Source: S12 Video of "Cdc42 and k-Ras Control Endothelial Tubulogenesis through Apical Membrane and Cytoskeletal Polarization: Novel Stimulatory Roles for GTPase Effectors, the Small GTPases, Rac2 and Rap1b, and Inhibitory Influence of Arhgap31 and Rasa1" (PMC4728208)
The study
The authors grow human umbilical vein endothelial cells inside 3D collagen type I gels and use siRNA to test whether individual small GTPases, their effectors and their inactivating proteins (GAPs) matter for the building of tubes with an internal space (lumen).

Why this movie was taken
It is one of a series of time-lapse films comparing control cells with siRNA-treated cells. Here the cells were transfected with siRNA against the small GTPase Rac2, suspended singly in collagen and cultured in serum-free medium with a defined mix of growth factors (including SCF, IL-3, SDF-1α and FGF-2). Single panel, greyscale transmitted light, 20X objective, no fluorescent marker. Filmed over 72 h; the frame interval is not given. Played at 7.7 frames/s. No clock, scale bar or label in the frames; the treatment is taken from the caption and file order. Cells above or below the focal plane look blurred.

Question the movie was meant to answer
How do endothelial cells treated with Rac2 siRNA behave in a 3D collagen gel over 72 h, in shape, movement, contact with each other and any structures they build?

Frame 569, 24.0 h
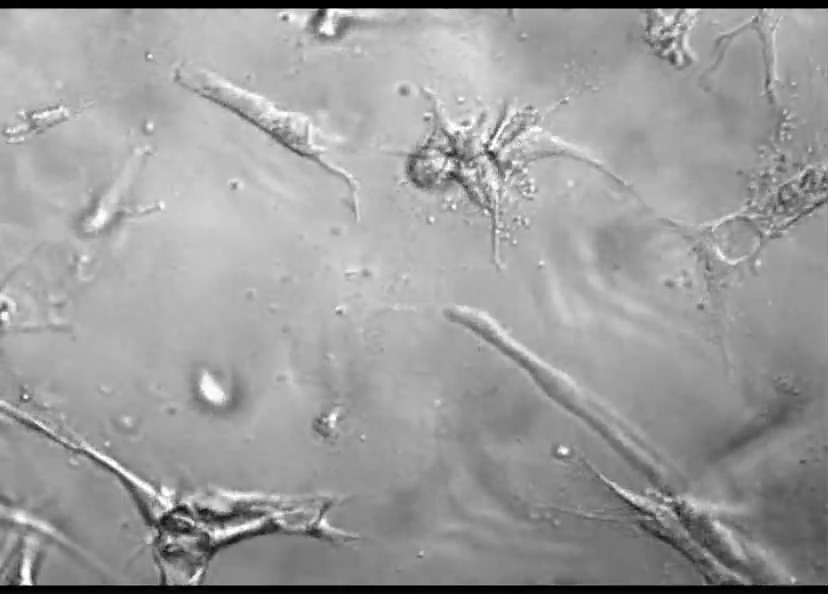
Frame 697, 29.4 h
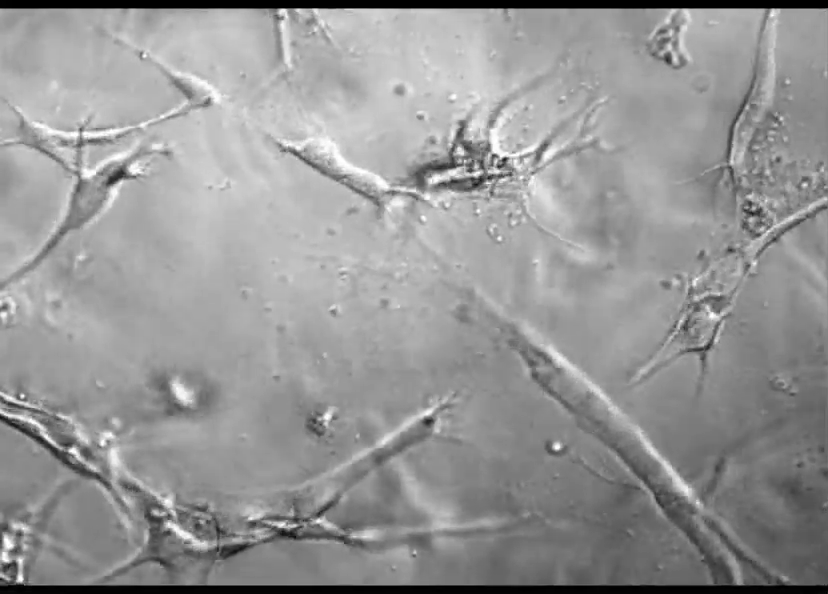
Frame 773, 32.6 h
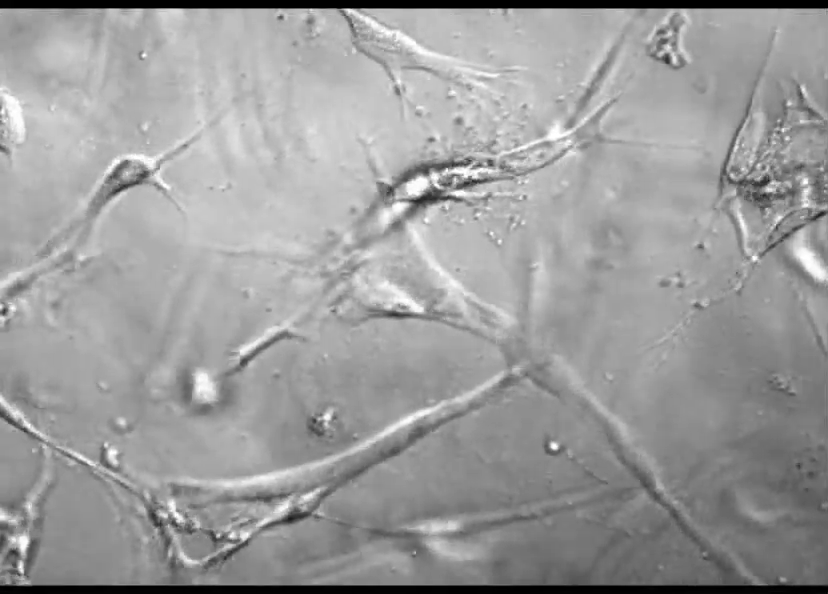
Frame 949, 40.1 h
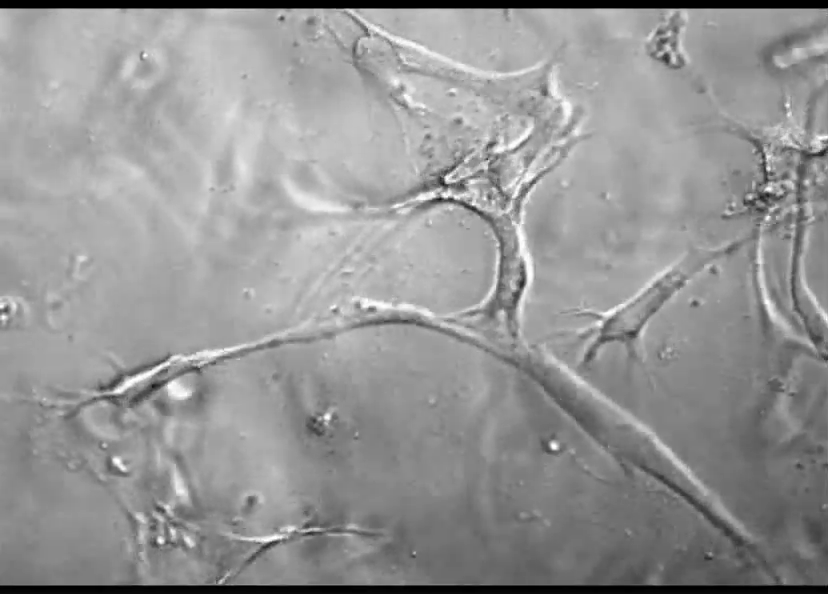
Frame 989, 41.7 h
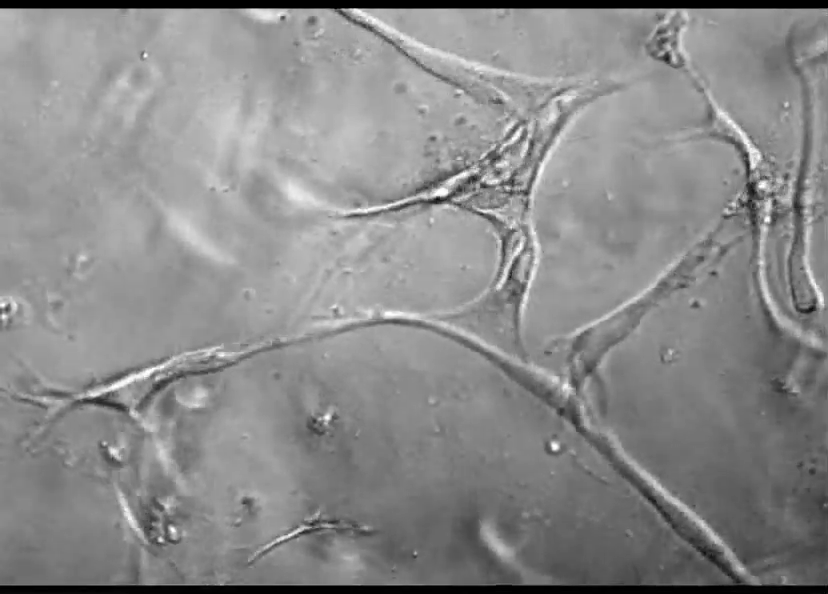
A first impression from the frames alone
Cord width seems to fall when a second anchor attaches and recover when it lets go. Frames: the cord is broad and smooth-edged while its upper end is free or only fanning out (24.0-30.8 h). It narrows once the lower-left strand and the clump attach (32.6-37.0 h), then broadens again at 39.1-40.1 h after the lower-left strand detaches. It thins locally again as another sprout attaches (about 41.5-43.2 h). Inference: axial network tension may collapse an opening lumen, so loss of tube width here could be a mechanical result of unsettled junctions, not a failure to make apical membrane. Redistribution of cell bodies along the cord would look similar, and a sliding wide segment was seen at 41.7 h.

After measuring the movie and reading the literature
Cord thins as a wide cell segment leaves
In the one cord measured, thinning about threefold and later refilling are real, but the thinning starts before the neighbouring strand touches it and travels along the cord like a cell body sliding away, so the film does not show that pulling by a new branch squeezes a tube shut.

Two limits come first. This is one cord, with one attach-and-release cycle. And the test that would best support sliding cells, conserved area, came out against it: by hand outline the visible area falls from 21,148 to 9,627 pixels and does not reappear in the visible upper sheet. Cells cross the frame edges, so this does not prove emptying either.

The reader saw a cord that was broad, thinned while a second strand was attached, and broadened after it let go, and suggested that network tension may squeeze an opening lumen shut.

The width change is real: about 27 to 8 pixels in the middle and back to 26-34. Debris holds position and no frames repeat. The sequence is not as described. The free cord was already part thin, part broad. The lower half thins at frames 718-721, about 1.5 h before the strand's filopodia arrive at 754-760. Thinning then moves up the cord in order at 7 of 7 positions over about 4.6 h, and its front looks like the tail of a wide segment leaving a thin strand behind.

Several measurements favour the reader. Five of seven positions reach half-fall after contact. The cord's upper fan nears the clump at about 733-748, so an earlier anchor is possible. Six of seven positions half-recover only after release, nearly together, within 0.5-1 h; the seventh is contaminated by a crossing strand. The later thinning follows attachment of the clump's sprout. On the other side, the cord is widest while that sprout is arriving, and bodies are seen advancing from both ends as it refills.

I favour sliding cells (about 60%), with attachment perhaps helping to move or hold them (17%), and lumen collapse by tension at 15%. Seen: the front, the tail, the refilling from both ends. Untested: cell identity, lumen, force and cause.

Other movies were only looked at by eye. A Rasip1 cord is thick with a strand still in contact but later thins as two sprouts join; a control network stays broad with several arms. These do not support a simple anchor rule, and do not exclude one.

The passages I read in the source paper do not report this, and Fig 1 shows only 72 h areas. The nearest known result is in zebrafish, where cells leave a segment and it narrows when a new sprout connects (PMC4401649). What is left as new is one unlabelled, unperfused cord that refills. Nuclear labels and a lumen dye would decide it.

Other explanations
(a) Axial tension from added anchors collapses a lumen: about 15%. For: thinnest while the strand is attached; recovery 0.5-1 h after release in 6 of 7 positions; later thinning after the clump's sprout attaches; area lost. Against: onset about 1.5 h before the lower-left strand (an earlier pull from the clump is not excluded); a front with a tail, not a uniform loss; widest state while a sprout is arriving. Not testable here: force, lumen.
(b) Mixed: bodies migrate, and attachment or release helps to recruit, hold or free them: about 17%. For: timing of recovery. Against: retreat starts before touch.
(c) Emptying or shape change without outside tension: about 7%. For: area loss. Against: a travelling end with a distinct tail.
(d) Focus, drift or tracing artefact: about 1%. Static debris holds position and the change is plain by eye.

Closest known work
Nearest: PMC4401649 (opened by passages). In zebrafish, cells migrate out of a vessel branch and leave a narrow single-cell connection; when a venous sprout connects, the nearby segment narrows as its cells move up. Same: a segment narrows as cells leave, near a new connection. Different: living vessels with labels and flow, ending in detachment. Left as new: only one unlabelled, unperfused cord in collagen that later refills.
PMC3795766 (opened by passages): after a sprout connects, a branch goes from multicellular to partly unicellular, then detaches.
PMC8380458 (opened by passages): in rasip1 mutants a stalk cell detaches and moves up, leaving one cell spanning the gap; some lumens collapse.
PMC12848307 (opened by passages): vessels constrict through circumferential actomyosin and cell rearrangement; not axial pull by a new branch.
PMC6240100 and PMC7603353: seen in search only.

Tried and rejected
Automated width near the junction: rejected, the tracer jumps onto the side strand. Single-number front position: noisy at frames 727-745 and 790, so half-fall times at fixed positions were used. Area conservation: failed within the frame, and open-ended because cells cross its edges. Image registration on two of three debris patches failed when cells crossed them. Width was not measured in controls or against a count of anchors across many events, so the reader's proposed comparison is not done.

